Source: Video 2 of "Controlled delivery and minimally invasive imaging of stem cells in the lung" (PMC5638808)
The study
The authors examine how stem cells delivered through the airways in small volumes of liquid are carried and where they end up, using gelatin tubes as model small airways, then rat, pig and human lungs.

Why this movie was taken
It belongs to the in vitro tests that used fluorescent microparticles before cells. There are no cells here. White spots are fluorescence from the particles (commercial beads, 1 or 10 µm in the study; the size in this file is not confirmed). The tube is a gelatin channel 1 mm in diameter. If this is Video 1, the illumination is LED epi-illumination, which views the channel surface. Single greyscale panel; no clock or scale bar is printed, and the frame interval is not stated.

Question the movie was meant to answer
Where are the particles in the tube over time, and how does their distribution change in relation to the liquid plug?

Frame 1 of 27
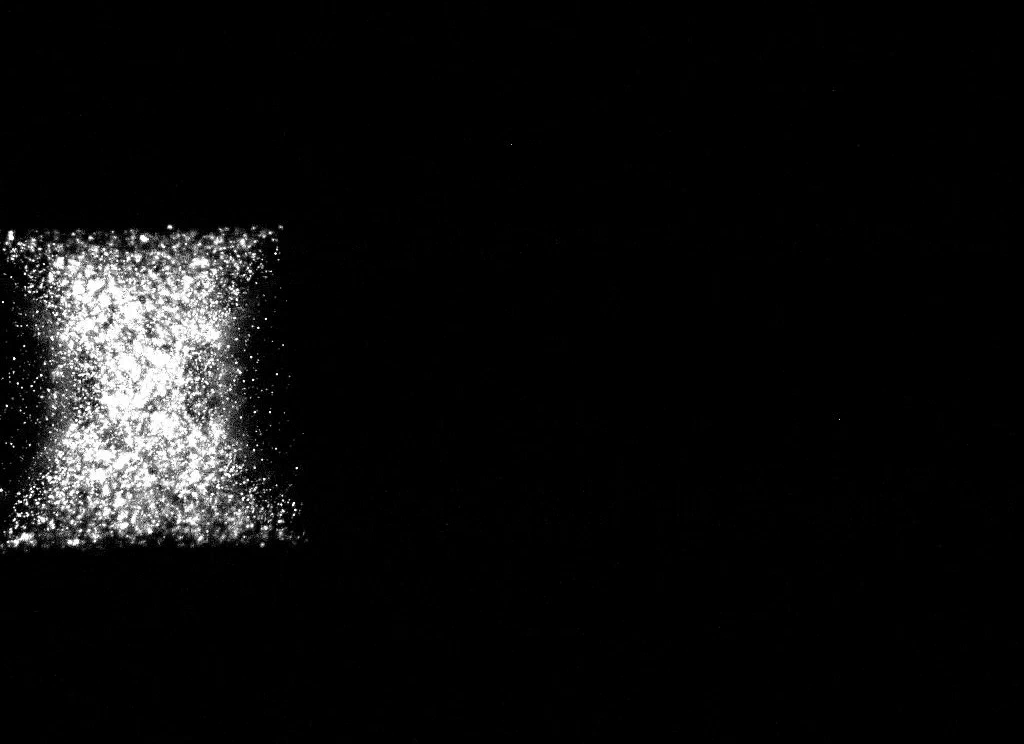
A short plug of liquid loaded with fluorescent microparticles bridges a 1 mm gelatin channel that stands in for a small airway; there are no cells, and the beads are passive stand-ins for the stem cells to be delivered later. In such a tube, surface tension holds the liquid as a plug between two air-liquid menisci. When air pressure drives a plug along, it typically leaves a thin film on the wall behind it, so suspended particles are shared between the moving liquid and the wall. That partition would decide whether cells coat an airway or travel deeper, and it is what the movie can test.

At this moment nearly all the beads are inside the plug, so densely packed that their signal saturates in the middle. Both ends curve inward, with the liquid reaching further along the walls than at the centre, as expected for an aqueous plug wetting gelatin. Sparse single beads lie just beyond each meniscus, probably in thin liquid at the wall edge of the curved interface. The channel ahead is essentially bead-free, so it has not yet received particles. One frame cannot show whether the plug is moving or resting; bead deposits appearing behind an advancing plug would indicate instillation.

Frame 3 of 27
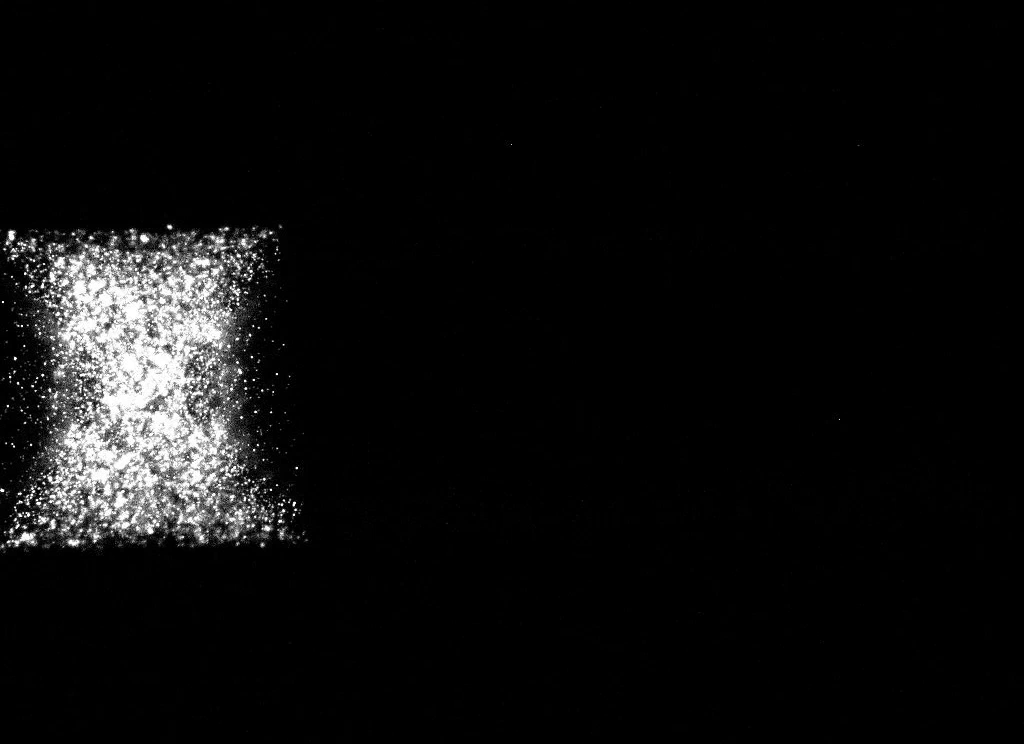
The plug is almost at rest, but its liquid has already begun to creep toward the empty channel while its edges hold still. The beads in the core shift together in that direction, by about 0.1% of the tube diameter in the first step and 0.3% in the second. A coherent, growing shift points to a small driving pressure that is rising, and does not look like Brownian motion, which would be random from bead to bead. With both contact lines unmoved and no bead trail on either side, the liquid lays down no visible new film, so the beads are not yet being shared out along the channel.

The beads differ in how far they follow the liquid. Those in the core move most, those in the thinner liquid near the menisci and beside the walls move less, and the outermost ones, like the isolated speck far ahead, stay in place. This is the pattern expected when liquid slips past a no-slip wall between pinned edges; the stationary beads are probably stuck to the gelatin or held at the contact line.

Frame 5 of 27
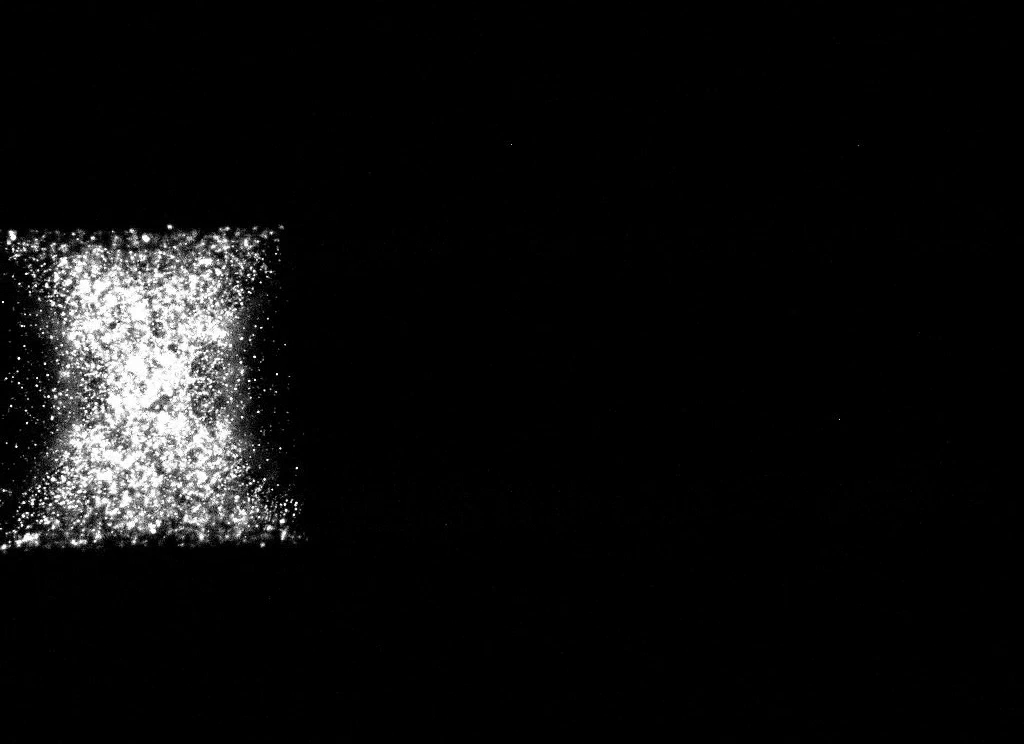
The plug's liquid keeps gathering speed toward the bead-free channel while its outer edges stay pinned to the gelatin. The core advances by about 0.6%, then 0.9% of the tube diameter per frame, and the central parts of both menisci move with it. The step grows by nearly the same amount each time, as expected if a driving pressure is being raised steadily; evaporation would not be expected to speed up in this way. The distant speck does not move, so this is not the whole tube shifting.

Contact-line hysteresis probably holds the edges, so the leading meniscus flattens slightly and the trailing one deepens until the line slips. Many sparse beads in the hollows of both menisci drift too, though less than the core, so they sit in liquid; only the outermost ones, near the leading contact line, stay in place. The sparse zone behind the trailing meniscus widens slightly as the dense liquid leaves it, but there is no clear bead trail yet. The larger bead patches in the core move with the liquid, so at least most of those beads are suspended and not lying on the wall.

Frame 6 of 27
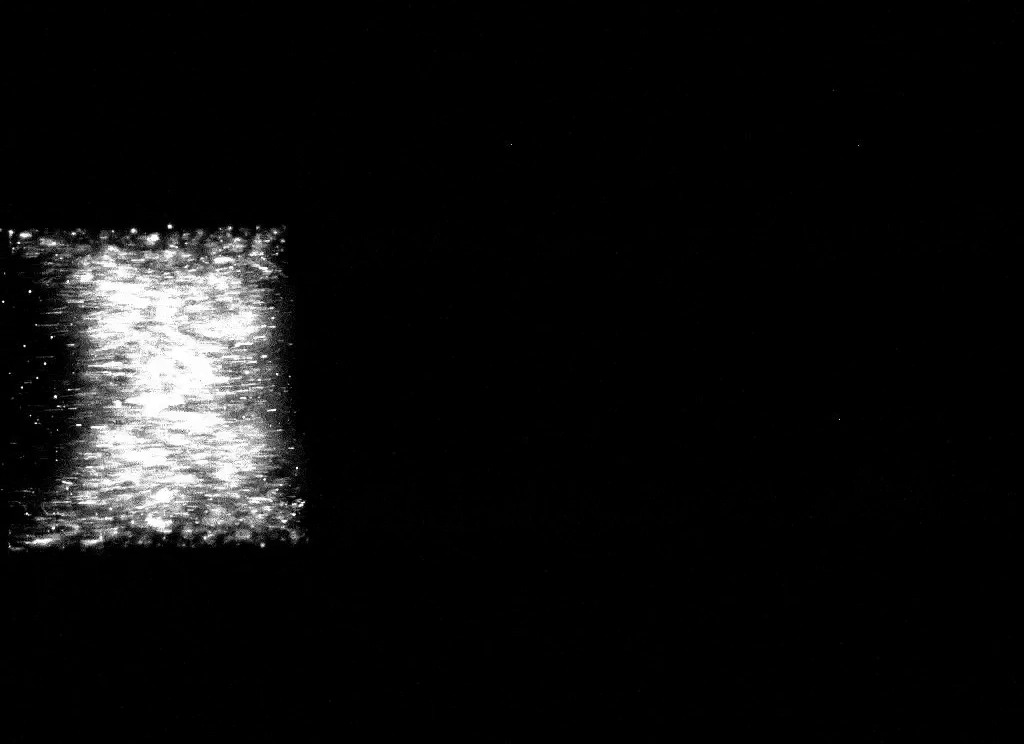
The plug is now clearly being driven along the channel, most likely by air pressure: the suspended beads smear into axial streaks during the exposure, and the central parts of both menisci advance by about a tenth of the tube diameter. This coherent motion makes evaporation or weak circulation an unlikely main cause and favours instillation.

The leading contact line still barely moves at the walls, so its meniscus has nearly flattened as liquid fills the former hollow and overtakes the sparse beads there. That supports the pinning suggested earlier. Many beads along the side walls, and a few among the streaks, remain round, consistent with slow liquid near a no-slip wall or attachment to gelatin.

Behind the trailing meniscus, scattered beads remain in the vacated zone, but fewer than before, so some were probably swept up or carried off. This is not yet a substantial deposited film; most beads still travel with the plug, and the channel ahead remains bead-free.

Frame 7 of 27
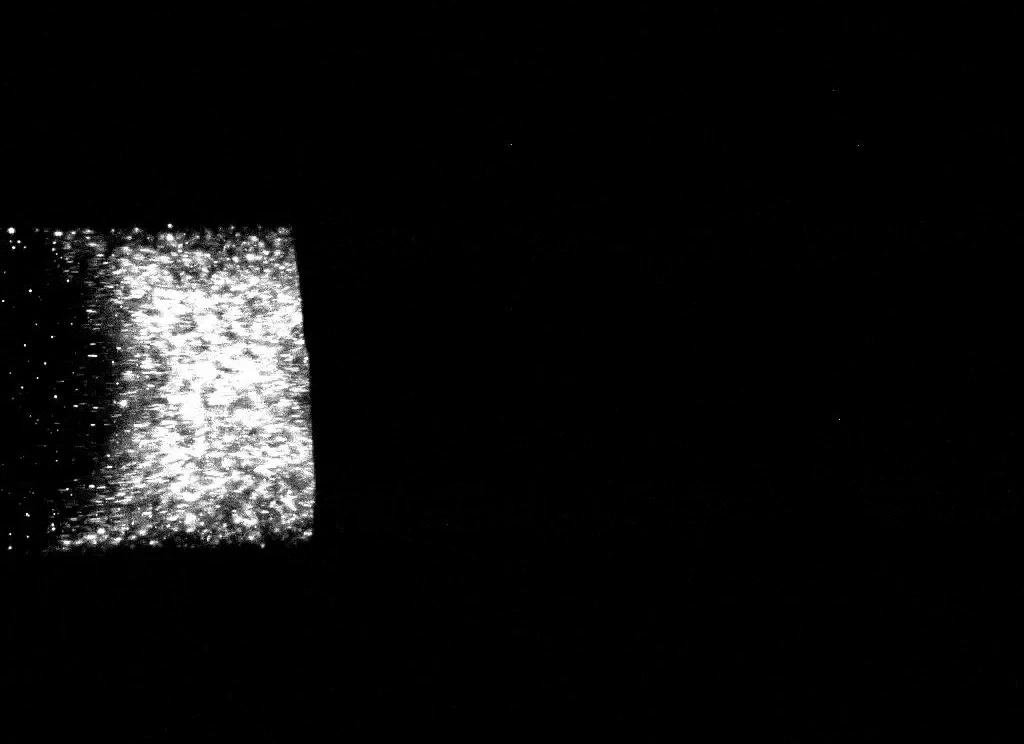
The trailing contact line has now slipped free, so the rear of the plug moves as a whole: its liquid at the walls and its hollow centre both advance by roughly 0.12-0.15 tube diameters. The leading contact line creeps only about 0.03 diameters, so much of the displaced liquid has filled the remaining hollow at the front. Dense beads now reach a sharp, almost straight leading edge, a nearly flat meniscus as expected if the front still resists wetting dry gelatin.

Bead streaks are shorter in the plug's core, so flow has probably slowed since the last frame, perhaps because that flattened, resisting front opposes the driving pressure. Streaks persist near the rear meniscus, so liquid there is still moving.

Behind the plug, several round beads keep their positions after the meniscus passes, consistent with attachment to gelatin or a very thin film. They are few; nearly all the beads stay with the liquid, and none has passed ahead.

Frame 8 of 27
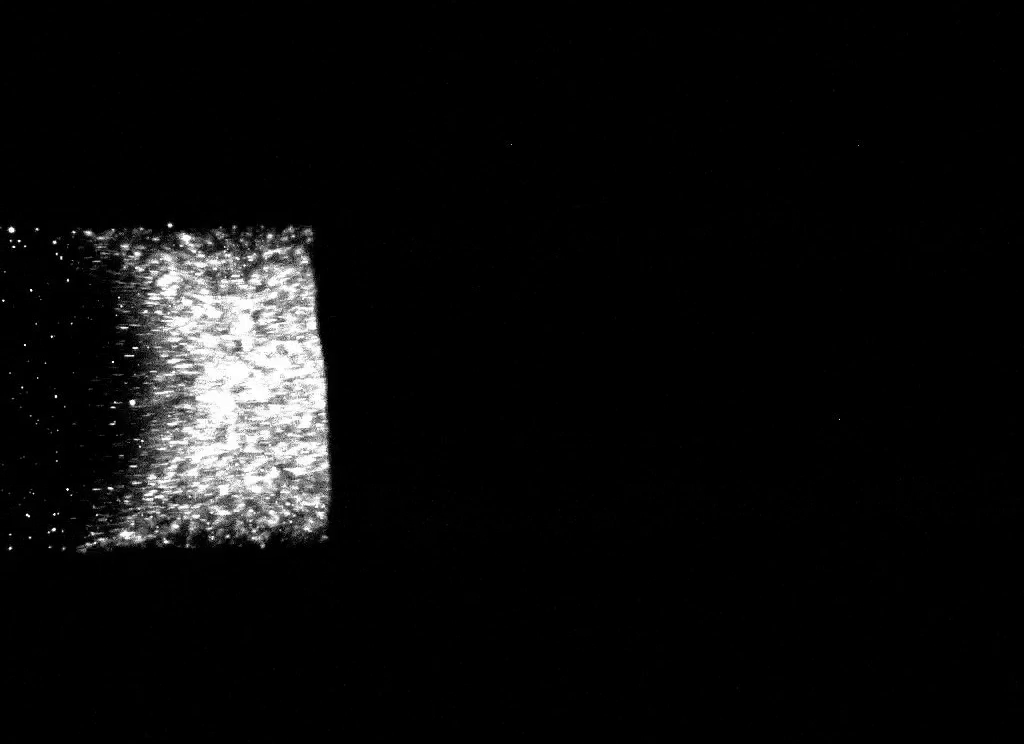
The plug's leading contact line now slips as well, so instillation becomes true translation over fresh gelatin. The front advances about 0.05-0.06 tube diameters, at the walls as well as the centre, and stays nearly flat, which suggests that the advancing line still resists wetting.

The rear meniscus moves further, roughly 0.07-0.10 diameters, so the plug shortens slightly. With the front hollow already filled, some liquid may be going into a bulging front or a thin wall film; this view cannot separate them. The yielding of the front has not yet sped the flow up: streaks in the core are about as long as before, and core patches advance about 0.09 diameters, less than the 0.12 of the previous step. The resisting front probably still limits the liquid. These core patches outrun the front, as expected if axial liquid moves fastest and turns outward behind the meniscus.

One conspicuous round bead creeps only about 0.02-0.03 diameters as the rear meniscus passes it, probably lagging in slow liquid near the wall. Deposition therefore remains sparse, with nearly all beads still travelling in the plug and none ahead of it.

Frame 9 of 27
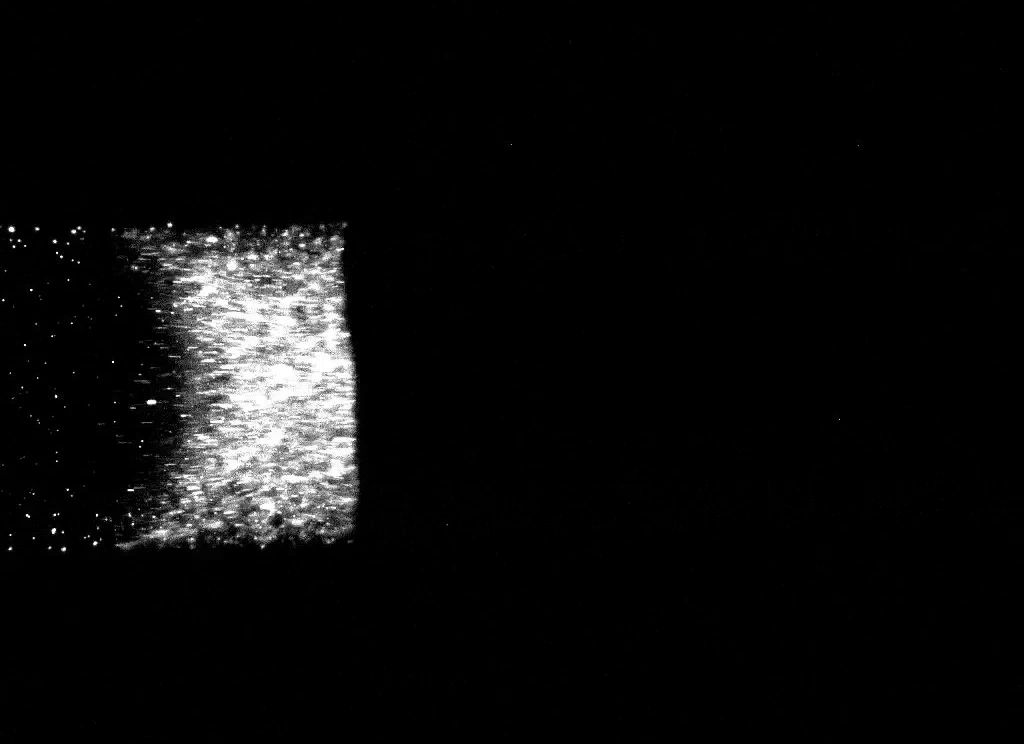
The plug has settled into nearly whole-body translation, with both contact lines now sliding over the gelatin. Its front advances about 0.09-0.10 tube diameters, roughly twice the previous step, and its rear about 0.10-0.12, so the plug shortens little. The front stays nearly flat while moving faster, consistent with continued resistance to wetting, and the applied pressure now probably mainly balances viscous drag and contact-line resistance.

The beads show a cross-channel speed difference: they streak axially through the core but stay rounder beside the walls, as expected for slow near-wall liquid. The conspicuous bead noted earlier now lies in the nearly emptied zone behind the dense suspension, yet it streaks and advances about 0.06 diameters. It is therefore not stuck, and is probably dragged in thinning liquid at the rear meniscus. Beads farther back hold their positions, so that sparse deposit persists. Nearly all the beads remain in the plug, with no clear release ahead.

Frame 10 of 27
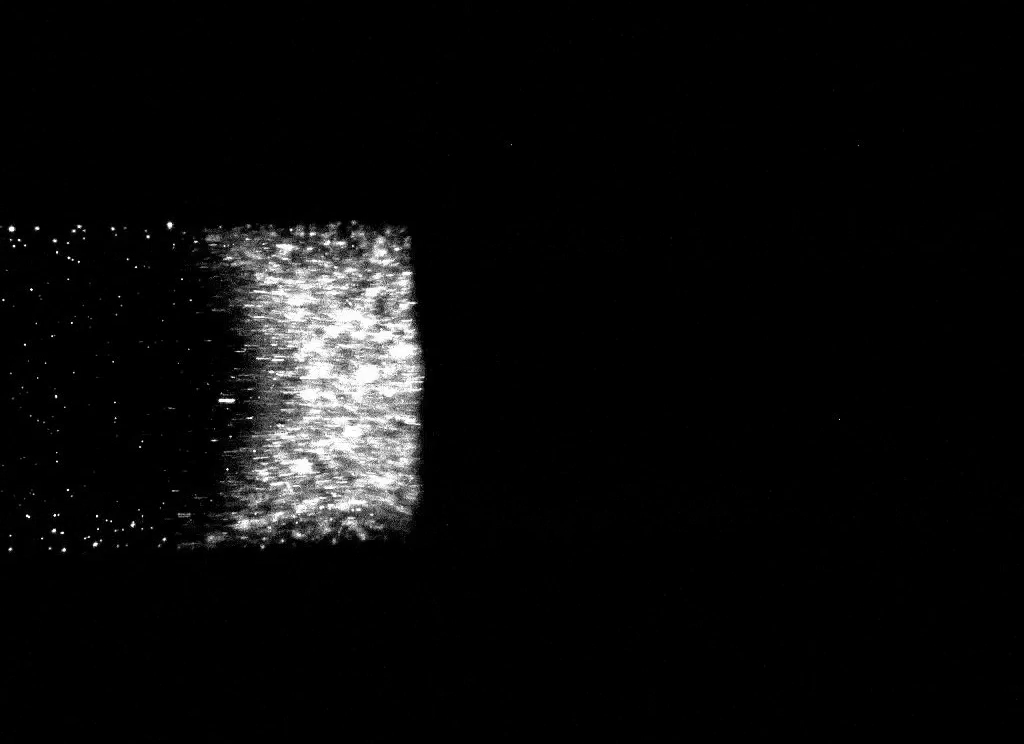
The plug accelerates along the channel. Front and rear both advance about 0.2 tube diameters, roughly double the previous step if the frames are evenly spaced, and the core keeps nearly the same length. Contact-line resistance is therefore no longer stalling it, and the applied pressure probably works mainly against viscous drag and moving contact lines. The front's centre leads its edges slightly, as expected when an advancing line resists wetting.

The conspicuous bead now travels about 0.23 diameters, slightly more than the plug, and leaves a longer streak. It is therefore being carried with the rear liquid, perhaps at its meniscus; my earlier idea that it was being left behind in thinning liquid now looks doubtful.

The withdrawing rear exposes a few more beads, mostly near the side walls, while beads farther back stay fixed. Little is deposited even at this speed, so any trailing film is probably thin or bead-poor. Nearly all the visible beads remain in the plug, with no release ahead.

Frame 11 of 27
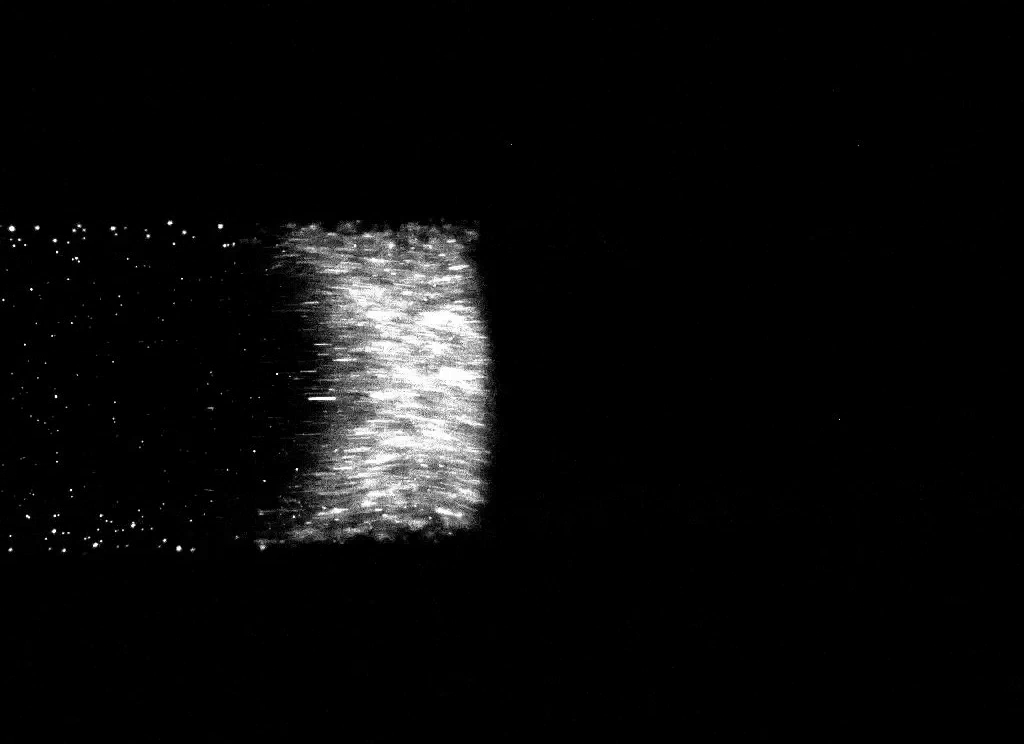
The plug keeps advancing over fresh gelatin at about 0.2 tube diameters per frame, front and rear nearly together, so its bead-dense core is shortening little. Axial streaks lengthen through the core, suggesting that the liquid is moving faster during this exposure even though the front's average step has barely grown.

The conspicuous bead now advances about 0.29 diameters, clearly more than the plug, and closes on the dense suspension ahead. It is probably in fast liquid near the axis rather than held at the rear meniscus, as I suggested. In a translating plug, axial liquid typically outruns the menisci, turns outward at the front and lags along the walls. The shorter streaks and rounder beads beside the walls fit this, though the return path is not resolved.

The rear exposes a few more round beads, at the side walls and across the channel, while older deposits stay fixed. Deposition remains sparse; nearly all visible beads travel with the plug, and none has passed ahead.

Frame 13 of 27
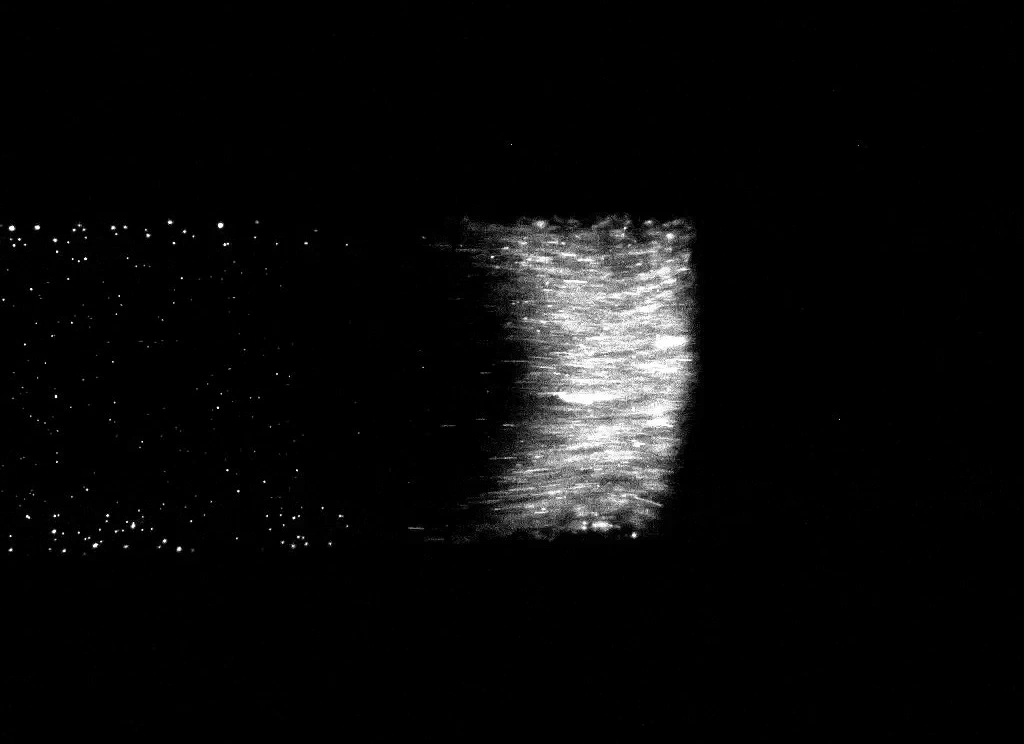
The plug is still accelerating. Front and rear advance together by about 0.30, then 0.34 tube diameters per frame, and the bead-dense core keeps nearly its full length, so little suspension is being lost. The leading contact line lags by about 0.1 diameter along one side wall, probably because wetting resistance differs locally.

The internal circulation, unresolved earlier, now shows in the streaks: they tilt toward the axis at the rear and splay toward the side walls at the front. A bright patch stays just behind the front while drifting off-axis, as expected where fast axial liquid meets the advancing meniscus and turns outward. The conspicuous bead moves faster than the plug and appears to merge with the dense suspension, supporting its near-axis position.

The rear has now cleared the stretch where the plug first stood, and the deposit changes there: it thins about fourfold just beyond the plug's original leading contact line, with a side-wall cluster near that old edge. The gelatin beyond was covered for only a few frames, so contact time or the plug's earlier arrival probably set the denser deposit. Some beads just behind the core still streak forward. Greater speed has not visibly increased deposition, and no release appears ahead.

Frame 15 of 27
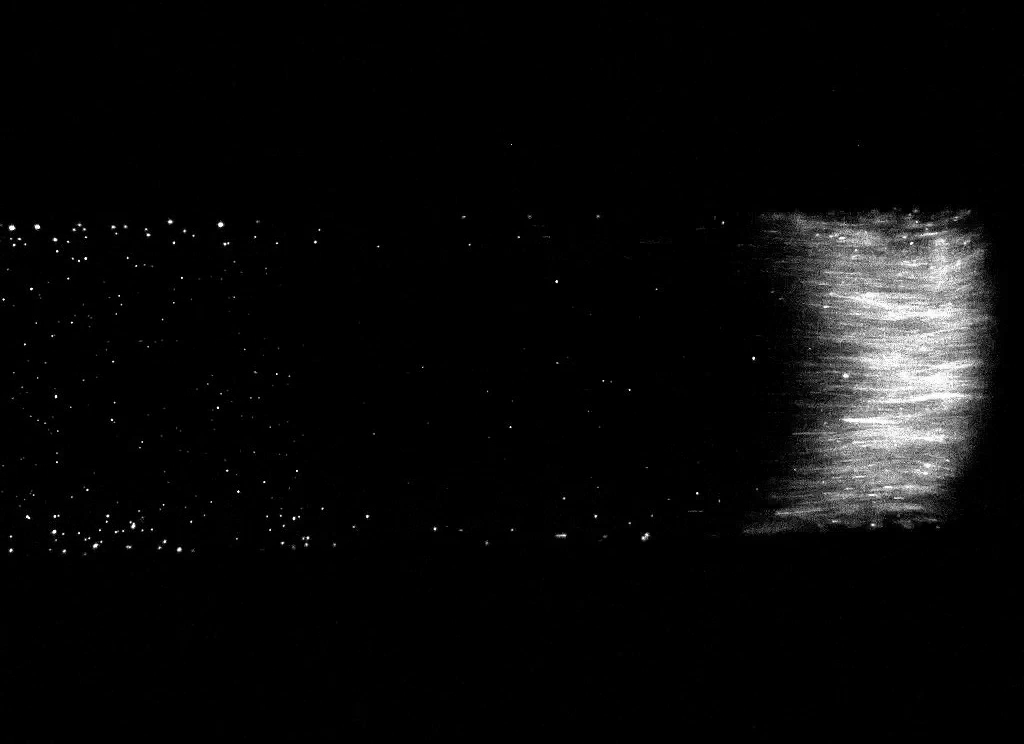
The plug keeps accelerating: its front and rear each advance about 0.9 tube diameters over two frames. The leading contact line does not move evenly. It first surges along one side wall, tilting the front by roughly a quarter diameter, and dense suspension crowds into that leading corner. The centre and opposite wall then catch up, leaving a nearly symmetric front with its centre ahead. Local differences in gelatin wetting or surface roughness probably let the line slip at different times, before surface tension evens out the meniscus.

The rear leaves only sparse beads, more of them near the side walls. Many stay fixed, but several near one side wall drift forward after the dense liquid has left, by about 0.06 and then 0.03 diameters for one bead. My earlier description of these deposits as fixed was too broad: the slowing drift suggests a thin film, still mobile before it settles.

The bead-dense core keeps its length, so little suspension is being lost even at this speed. No release is visible ahead.

